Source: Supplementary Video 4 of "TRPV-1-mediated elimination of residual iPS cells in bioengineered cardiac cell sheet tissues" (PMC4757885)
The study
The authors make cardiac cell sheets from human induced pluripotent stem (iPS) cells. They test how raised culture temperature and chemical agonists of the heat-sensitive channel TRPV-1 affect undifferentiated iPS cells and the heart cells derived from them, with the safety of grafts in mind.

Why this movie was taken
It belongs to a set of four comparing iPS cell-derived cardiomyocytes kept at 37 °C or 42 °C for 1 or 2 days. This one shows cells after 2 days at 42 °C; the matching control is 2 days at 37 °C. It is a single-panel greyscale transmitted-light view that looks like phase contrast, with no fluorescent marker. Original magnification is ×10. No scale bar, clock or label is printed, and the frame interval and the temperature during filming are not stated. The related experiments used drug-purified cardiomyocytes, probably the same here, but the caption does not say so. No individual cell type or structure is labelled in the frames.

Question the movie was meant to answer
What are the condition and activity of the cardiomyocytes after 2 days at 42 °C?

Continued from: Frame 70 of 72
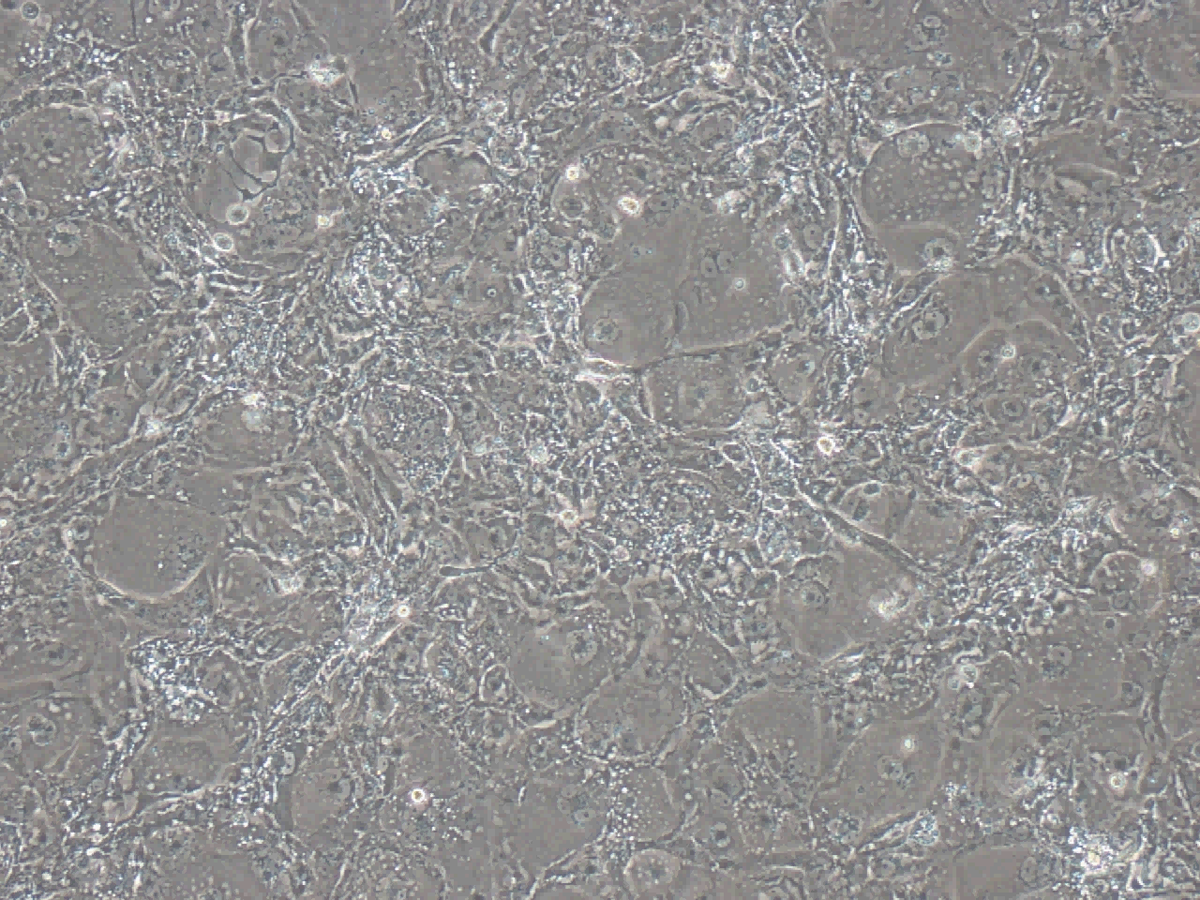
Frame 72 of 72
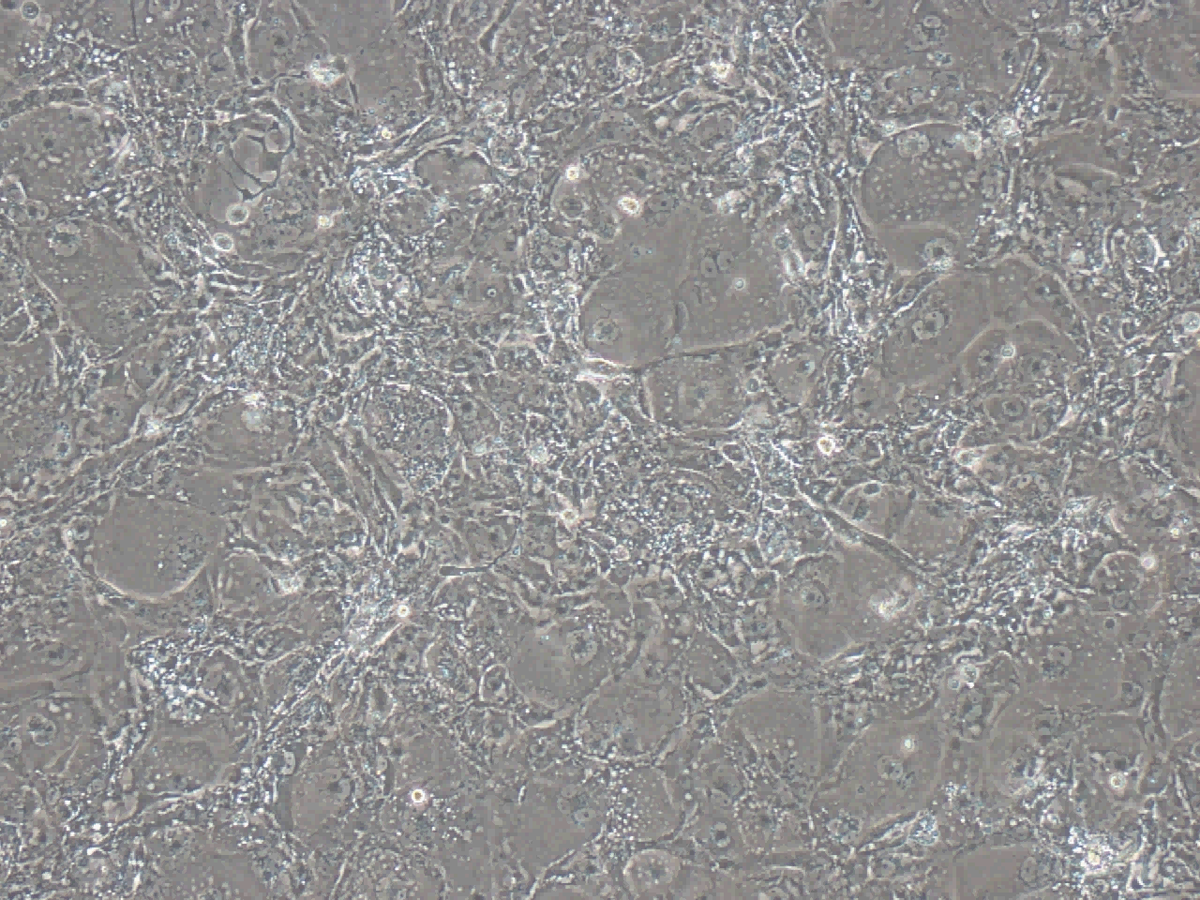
The heart cells end the recording partway through relaxing from their third beat. The active patches stay pulled aside in frame 71 and have slid back part of the way by frame 72, with the band beside the broad nucleated cell retreating from its nucleus. The loose rounded body takes two more small steps along the small cell's curved border without following this recoil, so slow drift in the medium still fits best.

Over the whole movie, most cells stay spread and attached, none visibly blebs or lifts off, and the layer makes three spontaneous, near-synchronous contractions about 25 to 26 frames apart. The cells that shorten are therefore alive after two days at 42 °C, with enough pacemaking, calcium handling, sarcomere function and coupling to beat together. The beat is small and patchy, and the pauses are long. Whether the heat slowed or weakened it depends on the 37 °C control, the frame interval and the temperature during filming.

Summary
After two days at 42 °C this layer of iPS cell-derived cardiomyocytes still beats spontaneously. Three contractions begin at frames 18, 43 and 69 and peak at frames 19, 44–45 and 70–71, about 25 to 26 frames apart; the last is still relaxing at frame 72. In each, the same granular, strand-rich patches are pulled in the same directions and recoil within about four frames, then rest. Patches far apart start within one frame, as expected if depolarization admits calcium, sarcomeres shorten and gap junctions spread the excitation; calcium and voltage are not reported here. The beat is small and patchy: the largest shift is under a tenth of a nucleus's width, only about a tenth of the field moves clearly, and some broad flat cells and the long strand hardly move. No attached cell visibly blebs, rounds up or lifts off. Separately, a loose rounded body leaves the dense cluster and reaches a small cell's curved border by frames 70–72. Fainter bodies drift the same way, so slow flow in the medium carries them.

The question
The movie largely answers it. For activity, the cardiomyocytes contract spontaneously, regularly and nearly together. In the matched 37 °C, 2-day movie the beats come about every 15 frames and the average tissue movement is nearly twice as large; in the 42 °C, 1-day movie they come about every 24 to 25 frames, with larger movement. If all were filmed at the same rate, the heated layer beats at about 60% of the control rate. One field per condition cannot separate heat from differences between fields, or from temperature during filming, since the beating of such cells slows on cooling [PMC10098744]. For condition, most cells stay attached and spread, and frame 46 shows intact-looking nuclei. Contracting cells must be alive, but the viability of the still cells is not shown. The absolute rate is unknown: 26 frames would mean about 35 beats per minute at 15 frames per second, or 70 at 30.

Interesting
1. Rhythm slows without stopping. Heat may slow pacemaking or calcium cycling while contraction and coupling persist. I am confident of the three beats, moderately of the slower rate and not of the cause. In the movie taken one week after such heating, beats come about every 12 frames, so lasting arrest is not the rule, although that is another field and its one-week control was not compared. Filming one field before, during and after heating, at known temperature and frame rate with calcium imaging, would test this.

2. A broad, flat, nucleated cell shortens on one side by roughly 5% at each beat, while the large flat cell in the middle does not move (frames 19, 44, 70). Some flat cells may thus be spread cardiomyocytes and others passive or non-cardiac. Confidence is moderate for the motion, low for identity, because overlying cells could do the pulling. Troponin T and a membrane marker after filming would test this.

3. Bright granules are abundant within and between cells, and one cell region contains large, dark-edged pockets throughout (frames 1–72). These could be lipid, vacuoles, stress-related autophagy, debris or gaps between cells. I am moderately sure the structures are real, and unsure of their identity or link to heat. Lipid, LC3 and lysosome staining at both temperatures would help.

